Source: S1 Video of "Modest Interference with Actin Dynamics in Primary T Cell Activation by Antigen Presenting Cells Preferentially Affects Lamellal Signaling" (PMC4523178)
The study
The authors film primary mouse CD4+ T cells (5C.C7 TCR transgenic, primed in vitro) as they meet antigen-presenting cells (APCs; CH27 B cell lymphoma cells loaded with 10 µM moth cytochrome C peptide), and test what actin dynamics do in the organization of T cell signaling, using drugs that act directly on actin and blockade of costimulation.

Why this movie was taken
It is the actin example under drug treatment. The T cell expresses GFP-actin and is treated with 40 nM Jasplakinolide, a drug that stabilizes F-actin. Cells are at 37°C. By the caption, DIC is on top and a top-down maximum projection of the 3D GFP fluorescence (21 planes, 1 µm apart) is below, in false colour from blue (low) to red (high). The first and last frames seen show only grey DIC-like images, so it is unsure whether the fluorescence panel is visible in this file. One frame every 20 s, played at 2 frames per second; 34 frames. No clock or scale bar is seen in those two frames.

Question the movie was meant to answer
With the drug present, does a T cell couple to an APC, and where and for how long, if at all, does actin accumulate?

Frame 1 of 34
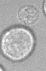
A CD4+ T cell is poised beside an antigen-presenting cell, and the two have not yet visibly coupled. The larger round cell is probably the CH27 B lymphoma cell, which displays cytochrome C peptide on MHC class II. The smaller, granular neighbour is probably the 5C.C7 T cell; I infer this from size, because no GFP-actin signal is visible to confirm it.

In untreated T cells, TCR recognition of the peptide, helped by costimulation through CD28 and adhesion through LFA-1, is known to trigger Arp2/3-driven actin polymerization at the contact. Actin spreads the T cell over the APC, usually peaks within the first minutes, then partly clears from the centre as filaments turn over, while signalling molecules gather there. Jasplakinolide stabilizes filaments and slows their disassembly, which can also deplete the monomers needed for new growth. The experiment therefore asks whether coupling, and the rise and fall of actin at the interface, survive when turnover is impaired.

Here the membranes lie very close and may just touch, but both cells remain rounded, with no broad flattened interface. The T cell shows no clear leading lamellipodium or uropod, so it is not obviously polarized; one frame cannot say whether the drug causes this.

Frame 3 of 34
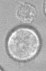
The T cell and the APC are lining up but have not yet coupled. Over about 40 s the APC shifts sideways by roughly a fifth of its diameter, while neighbouring cells at the edge of the field stay put, and it ends almost squarely opposite the T cell. The distance between the two cells hardly changes. The APC shows no protrusions, so drift or rolling is more likely than crawling, though a weak tether is possible.

The T cell's outline becomes fainter and less regular, its end toward the APC narrows, with coarse granular material in that half, and a thin projection seems to extend from the far side. That could be a filopodium, a retraction fibre or the start of a uropod. The cell's edge also loses contrast, however, as it would on leaving the focal plane, so real surface activity is not established, and the frame says little about how much cortical remodelling 40 nM Jasplakinolide allows. No flattened interface has formed, so there is no sign yet of the spreading that TCR-driven actin assembly normally produces.

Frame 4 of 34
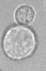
The T cell and APC have now come into contact, probably the start of coupling. Within 20 s the gap between them has closed, and the distance between their centres falls by about a tenth. The APC's border is drawn up into a shallow peak toward the T cell, and the T cell's facing edge looks slightly flattened. A deformed APC membrane suggests adhesion, perhaps LFA-1 binding ICAM-1 alongside TCR engagement of peptide-MHC, more than simple collision. The contact is still narrow compared with the T cell's width, so the T cell has not yet spread over the APC. Whether actin is gathering there cannot be told without the GFP-actin signal.

The T cell's far-side projection is no longer visible and its outline is round and smooth. It may have retracted the projection and rounded up, but its edge contrast has also reversed, which points to a change in height relative to focus. Either way, a stable uropod now looks unlikely.

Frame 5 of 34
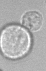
The T cell stays attached to the APC while changing position, which supports real adhesion over a chance touch. Within 20 s it swings roughly a quarter to a third of a right angle around the APC without separating. The APC's internal texture shows no clear matching turn, so the T cell has probably rolled or slid over its surface, though drift of a loosely tethered pair is possible.

The T cell now sits closer, and its facing edge is cut flat along the APC's curve, suggesting a slightly firmer contact. Vertical overlap could exaggerate this. It has not spread widely; the rest of its outline stays round, without an obvious lamellipodium. Such a mobile, limited contact fits an early couple, and perhaps reduced actin-driven spreading under Jasplakinolide, but timing alone could explain it.

The APC's border is smooth again, so the peak I took as adhesive pulling at frame 4 was transient and weak evidence. Coarse dark material still lies near the contact, but this does not establish polarization.

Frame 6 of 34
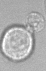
The T cell now contacts the APC through a short, lobed extension, while its rounded main body sits slightly farther off. Over 20 s a granular, ruffled-looking neck has appeared between the two cells where the facing edge was cut flat, and the free body looks smaller. The lobe lies across the APC's rim, which looks fainter there, so the membranes are closely apposed or overlapping.

The T cell has probably pushed out an actin-based protrusion at the contact, as TCR signalling and adhesion would promote, suggesting that Jasplakinolide at this dose leaves some local assembly or cortical remodelling. Alternatively, the body is pulling back while adhesion holds part of it, or pressure has driven out a bleb; without the GFP-actin signal these cannot be separated. The T cell's edge contrast has changed again, so a height change may exaggerate its shrinkage.

This supports attachment, but the broad, firmer interface I suggested at frame 5 has not held: coupling remains narrow and unstable in shape.

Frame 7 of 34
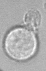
The T cell is now spreading over the APC, turning its narrow attachment into a wider interface. Within 20 s the lobe at the contact has become a granular band about twice as broad, roughly as wide as the T cell body, with small projections at both ends reaching along the APC surface. The APC's rim is interrupted beneath it, so the membranes are tightly apposed or partly overlapping.

The body behind has changed from round to elongated, pointing at the APC, which suggests the T cell is polarizing toward the contact. TCR and integrin signalling probably drive actin-based protrusion here, so 40 nM Jasplakinolide has apparently not abolished spreading; GFP-actin would be needed to show actin accumulation. A tilt of the couple could exaggerate both changes.

This favours active protrusion over the pulling-back or passive bleb I considered at frame 6. The pair also pivots slightly without separating, and the APC's changed internal texture suggests that it turns or shifts in focus too.

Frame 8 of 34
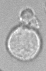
The T cell stays coupled, but its body and contact zone are reorganizing instead of settling into one flat interface. Within 20 s the elongated body has rounded up and swung around the APC, while a triangular lobe remains on the side it swung away from. The lobe's tip lies near the same part of the APC as the small projection seen there before, so that end may be held by integrin or TCR bonds while the body moves. An actin-driven lamella or a bleb growing from that side is also possible.

Lobe and body together span more of the APC, yet a narrow gap shows beneath much of the lobe. The APC's rim is uneven mainly under the body, where the closest attachment probably lies. The body's polarization toward the contact and the continuous band I described at frame 7 have therefore not lasted. Such rapid remodelling shows that the cortex is not frozen by 40 nM Jasplakinolide, though stable spreading is not yet evident.

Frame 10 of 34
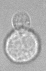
The T cell has closed up into one compact body and broadened its interface with the APC, the best sign so far of a tight cell couple. In the first 20 s the triangular lobe stops being separate and the cell becomes a smooth dome, its base about as wide as its body and a small projection left at one end. That fits TCR- and integrin-driven spreading, with the body flowing into an adherent lobe, though tilt or refocusing could contribute.

By the end the T cell has swung back around the APC and sits closer. The APC's rim is indistinct beneath it, from tight apposition or overlap. A faint line runs from one contact edge across the APC, perhaps a T cell process or an APC membrane fold.

A wide interface has now lasted two frames, about two minutes after contact, so 40 nM Jasplakinolide does not prevent coupling here. The couple still pivots, and actin accumulation remains unseen.

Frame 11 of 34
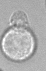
The T cell is widening its grip on the APC, so the couple is tightening. In 20 s its oval body, which narrowed toward the contact, has become a bell whose base is slightly broader than its cap. Its margins flare outward at the APC, with a small projection at one edge. The T cell stands as tall above the APC as before, so the change lies at the contact margins and is not a general flattening. TCR and integrin signalling probably drives protrusion at these edges while adhesion holds them, which suggests that 40 nM Jasplakinolide still leaves enough actin assembly for spreading. A tilt of the couple could give a similar profile.

Coarse granules now lie mainly near the interface, leaving a finer-textured cap behind. This could be organelles moving toward the APC, as in other T cell couples, but a focus change could also contribute. Both cells shift together without separating, consistent with firm attachment.

The faint line across the APC has gone, so the T cell process I considered at frame 10 was at most transient. Actin accumulation remains unseen.

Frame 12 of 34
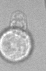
The T cell stays broadly attached to the APC, but its outward grip at the edges has relaxed. In 20 s the flared bell has become a straighter-sided column with a rounded cap, its base about as wide as its body, and the small edge projection is gone. The T cell has probably withdrawn its marginal protrusions while adhesion holds the rest of the contact. Myosin-driven contraction could do this, as could protrusions failing because Jasplakinolide limits the monomer supply. The T cell's edge contrast has also changed, so a change in height may account for part of the narrowing.

Coarse granules now also occupy the cap, which weakens my frame 11 suggestion that organelles were moving toward the APC.

The APC shifts sideways by about a tenth of its diameter while the T cell barely moves, so the couple pivots or slips slightly without separating. The interface is therefore durable but not fixed in shape, and actin accumulation remains unseen.

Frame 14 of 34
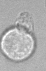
The T cell tightens its hold, and the APC border beneath it now looks disturbed. In the first 20 s its straight-sided body becomes a bell again, with a tapered cap and a base flaring along the APC, so the loss of marginal grip I described at frame 12 was brief. In the next 20 s the couple turns a few degrees: the T cell's position around the APC and the APC's internal texture move in the same sense, so at least part of the T cell's swing is rotation of the joined pair.

The inner line of the APC's border, smooth one frame earlier, bends sharply inward at one edge of the contact and flattens beneath it. The T cell may be pushing a protrusion into the APC, or pulling on its membrane at the contact edge through integrin and TCR bonds; actin assembly or myosin contraction could supply the force. However, the APC's outer rim still crosses the contact along its normal curve, as expected if the tilted T cell lies partly over or under its partner. A true dent is therefore unproven, and one frame cannot show whether the change lasts. Actin accumulation remains unseen.

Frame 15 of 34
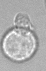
The T cell stays broadly attached, and the region where the two cells meet or overlap has widened. The inward bend of the APC's inner border has lasted another 20 s and now has a counterpart at the other edge of the contact, with granular material filling the lens-shaped zone between them. The T cell's base may be pushing into the soft B cell, but two overlapping rounded cells would give the same two-sided lens, and the APC's outer rim still crosses the contact near its normal curve. Overlap is therefore at least as likely as a hollow.

T cells are known to push actin-based protrusions into partner cells, so a small protrusion remains possible, as does myosin pulling on adhesive bonds; neither force can be read from this shape alone.

The T cell swings partway back around the APC, and the APC's texture turns the same way, so the joined pair has mostly rotated together. The T cell's body has become a smooth dome, with a small process flaring outside the APC at one margin. Its edge contrast has reversed, so part of this smoothing may be focus. Actin accumulation remains unseen.

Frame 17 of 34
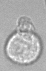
The T cell keeps its hold on the APC while reshaping the free part of its body. In the first 20 s an inner boundary becomes continuous and nearly straight across the APC, with a lens of granular material between it and the T cell body. The APC's outer rim still crosses the contact, displaced inward by only about a tenth of the APC's radius. The T cell therefore probably makes at most a shallow dent, and the deeper-lying inner line is more easily explained by the two cells overlapping. A rounded lobe also bulges at one side of the T cell's base, while the rest of its body fades, probably through a change in height.

By the end the lobe has merged into a compact body, and only a shorter oblique stretch of the inner boundary remains clear. The T cell may be contracting toward the APC through myosin, or changing tilt as the lobe is drawn in. The couple shifts together without separating, over four minutes after contact, so attachment persists in 40 nM Jasplakinolide. Whether actin persists there remains unseen.

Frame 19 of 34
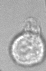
The T cell and APC now share a flatter junction across nearly the whole T cell base, and the couple is about five minutes old. In the first 20 s, the dark boundary between them extends to both margins of the contact and returns to the APC's normal curve. The inner oblique boundary within the APC fades and is then lost, so the shallow dent has relaxed, the cells overlap less, or both.

The APC's flanks instead rise toward the T cell, giving it a blunt, pear-like taper, with one side running almost straight into the T cell's margin. The T cell is probably pulling on the APC through integrin and TCR bonds, with myosin contraction a likely source; tilt could mimic part of this.

The T cell body shortens, then lengthens again while its cap fades, which may partly reflect height. The couple shifts sideways without separating, so adhesion persists in 40 nM Jasplakinolide. Actin accumulation remains unseen.

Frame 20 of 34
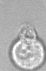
The T cell stays firmly coupled while shifting its grip around the APC. In 20 s it moves roughly a tenth of a right angle along the APC's curve, and the couple shifts together. The APC's coarse internal features largely keep their arrangement, so the T cell has probably slid or rolled its contact over the surface, not simply been carried by a turning partner.

The T cell's base remains about as wide as its body, flaring on the side it moves toward. There, granular material runs into the APC without a clear border, while the dark boundary is distinct only over the rest of the contact. The leading margin may be spreading by actin assembly and the trailing one slackening, though overlap could blur the border.

The APC's flanks now meet the T cell at clearer angles, so the pulling I suggested at frame 19 has eased, or was partly tilt. Adhesion thus tolerates a mobile interface in 40 nM Jasplakinolide; actin accumulation remains unseen.

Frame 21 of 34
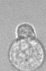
The T cell stays broadly coupled to the APC, with no clear further slide around it, so the grip has held for more than five minutes after first contact. In 20 s its tapered, flaring body becomes a fuller, rounded dome with one steep side, while its base remains about as wide as its body. The flared margin may have retracted as myosin tension rounded the cortex, or the cytoplasm may have filled the cap. However, edge contrast has changed in both cells, so a focus shift probably accounts for part of the new shape and for the APC looking slightly larger.

The dark boundary now appears toward both margins of the contact, broken near the middle. The blurred border I linked to spreading at frame 20 was therefore more likely overlap or focus than a stable advancing edge. The central break could be closer apposition or a small protrusion, but it does not show actin clearance. Durable adhesion in 40 nM Jasplakinolide is supported; actin accumulation remains unseen.

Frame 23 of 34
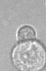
The T cell settles into a smooth, rounded dome with its base still broadly attached to the APC, more than six minutes after first contact. It does not get there directly: in the first 20 s its cap becomes slightly peaked and its base flares at one margin, then both features relax. Brief marginal protrusion followed by myosin-driven rounding could explain this, but a changing tilt or height is also possible.

The boundary is now almost continuous and follows the APC's convex curve. The T cell therefore seems to conform to its partner without deeply indenting it, and the central break I noted at frame 21 was transient. The APC shifts sideways slightly farther than the T cell, so the couple pivots or slips a little without separating.

Adhesion through TCR and integrins probably outlasts each edge movement in 40 nM Jasplakinolide. The dark boundary is DIC contrast and does not report actin accumulation.

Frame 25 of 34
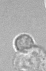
The couple is turning and the T cell settles closer to its partner, so the smooth, steady contact I described at frame 23 was only a pause. In the first 20 s the T cell swings between a tenth and a fifth of a right angle around the APC's centre. Its base slants, and the even boundary becomes a step, lower on the side it swings toward. The APC's coarse features turn the same way, and over the whole 40 s by about as much as the T cell, so the joined pair has mostly rotated as a unit, with little sliding of the contact. Such rotation needs no T cell motility and fits a firm attachment.

In the next 20 s both cells shift together, and the T cell's body rounds above a granular wedge lying within the APC's outline, beside a raised APC shoulder. An actin-based protrusion, or myosin pulling through integrin and TCR bonds, could make this hollow. However, the APC's rim fades as its height changes, so the T cell may simply lie partly over or under it.

Seven minutes after contact, coupling persists in 40 nM Jasplakinolide; actin accumulation remains unseen.

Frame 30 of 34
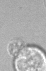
The couple keeps turning while the T cell's base sits further within the APC's outline, still attached more than eight minutes after first contact. Over 100 s the T cell moves roughly a quarter to a third of a right angle around its partner's centre. The APC's internal texture turns the same way by perhaps 20°, so much of this is the joined pair rotating, with a smaller slide of the contact. The T cell's exposed body becomes a lower, granular cap.

The contact is reshaped repeatedly: a sharp notch in the APC becomes a nearly straight slope, then an inner boundary reappears, ending as a hooked ridge at one side with granular material between it and the T cell. An actin-based protrusion could push such a pocket, or myosin pulling on integrin and TCR bonds could raise the APC's membrane around it. The T cell's edge fades as the APC's rim sharpens, however, so the couple probably tilts and overlap may account for much of the apparent depth. The T cell also looks briefly two-lobed, then compact again.

Adhesion therefore outlasts large interface changes in 40 nM Jasplakinolide; actin accumulation remains unseen.

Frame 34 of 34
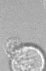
The T cell holds on to the APC to the end of the recording, about ten minutes after first contact, while its base keeps remodelling. Over the first 40 s the hooked ridge disappears and a wedge-shaped pocket, bounded by an inner line in the APC, becomes distinct below the T cell's base. Its flank also runs straight into the APC's margin, suggesting tension through integrin and TCR bonds. The T cell then rounds into a dome as the pocket's outline weakens. An actin-based protrusion may have pushed in and withdrawn, or myosin may have pulled the APC's membrane up around it; overlap could mimic either.

In the last 20 s both cells shift together without separating. The T cell's outline breaks up, probably through a height change, and granular material blurs one side of the contact.

The movie therefore shows durable coupling with a mobile interface in 40 nM Jasplakinolide. Without a visible GFP-actin signal, it cannot show where or how long actin accumulates, and without an untreated cell the instability cannot be assigned to the drug.

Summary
A T cell couples to an APC when its TCR binds peptide-MHC. In untreated T cells, TCR signalling, CD28 and LFA-1 are known to drive actin assembly that spreads the T cell, and filament turnover then clears part of that actin. Jasplakinolide stabilizes filaments and can deplete monomers.

The presumed T cell, identified by size, starts round and apparently uncoupled (0:00) and makes narrow contact at about 1:00. By 2:00 a granular band about as wide as its body joins it to the APC, and by 3:00 it has a broad base and stands about a quarter less tall above the APC. From 4:20 to about 5:20 an inner line bends into the APC beneath it while the APC's outer rim moves in by a tenth of its radius at most, so overlap with at most a shallow dent is likely. The junction is flatter at 6:00–7:20, then looks pocketed again from about 8:00. The T cell stays attached until recording ends at 11:00, about ten minutes after contact, while its position around the APC changes. Adhesive bonds hold the couple; surviving actin assembly and myosin tension probably drive some of the reshaping, and tilt and rotation of the pair account for some of it.

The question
The movie answers the question partly. The T cell does couple in 40 nM Jasplakinolide: contact begins at frame 4, the interface broadens at frames 7–10, and attachment persists through frames 14, 20 and 34. If coupling is dated from the wide interface, as in the study's companion clips, it starts near frame 7 and lasts about nine minutes, with no separation seen.

Where actin accumulates, and for how long, is not answered at all. No GFP-actin signal is visible in any frame, and neither granules nor dark boundaries in DIC report actin. With one couple and no untreated control, neither the drug's effect nor the frequency of coupling can be judged. In companion clips at the same dose, one T cell is elongated with a tail before it couples, and two others stay round and steady on the APC, so this cell's restlessness is not a uniform effect of the drug.

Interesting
1. The T cell's place around the APC moves back and forth, ending about 70° from its frame 7 position. At times the contact seems to slide (frames 4–5, 19–20, when the APC's texture does not follow); at others the joined pair mostly turns together (frames 13–15, 23–30). Sliding could mean bonds break and reform while adhesion persists, as in a mobile synapse. I am confident of the changed position, less so of each share. Beads fixed to the APC surface, with untreated controls and LFA-1 blockade, would test it.

2. Pocket-like zones recur within the APC's outline (frames 14–17, 25–34). They could be invasive T cell protrusions or APC membrane raised by pulling; in this same cell pairing an undulating interface and a large central invagination of the T cell are also known [PMC6821493]. Confidence is low, because overlapping round cells mimic them. Two-colour membrane imaging in 3D, with Arp2/3 or myosin inhibitors, would separate these.

3. The T cell's base flares and relaxes within 20–40 s (frames 11–14, 20–23). Protrusion and contraction may alternate, perhaps limited by monomer supply. Confidence is low because focus changes. Faster 3D imaging of F-actin and myosin across drug doses would test this.

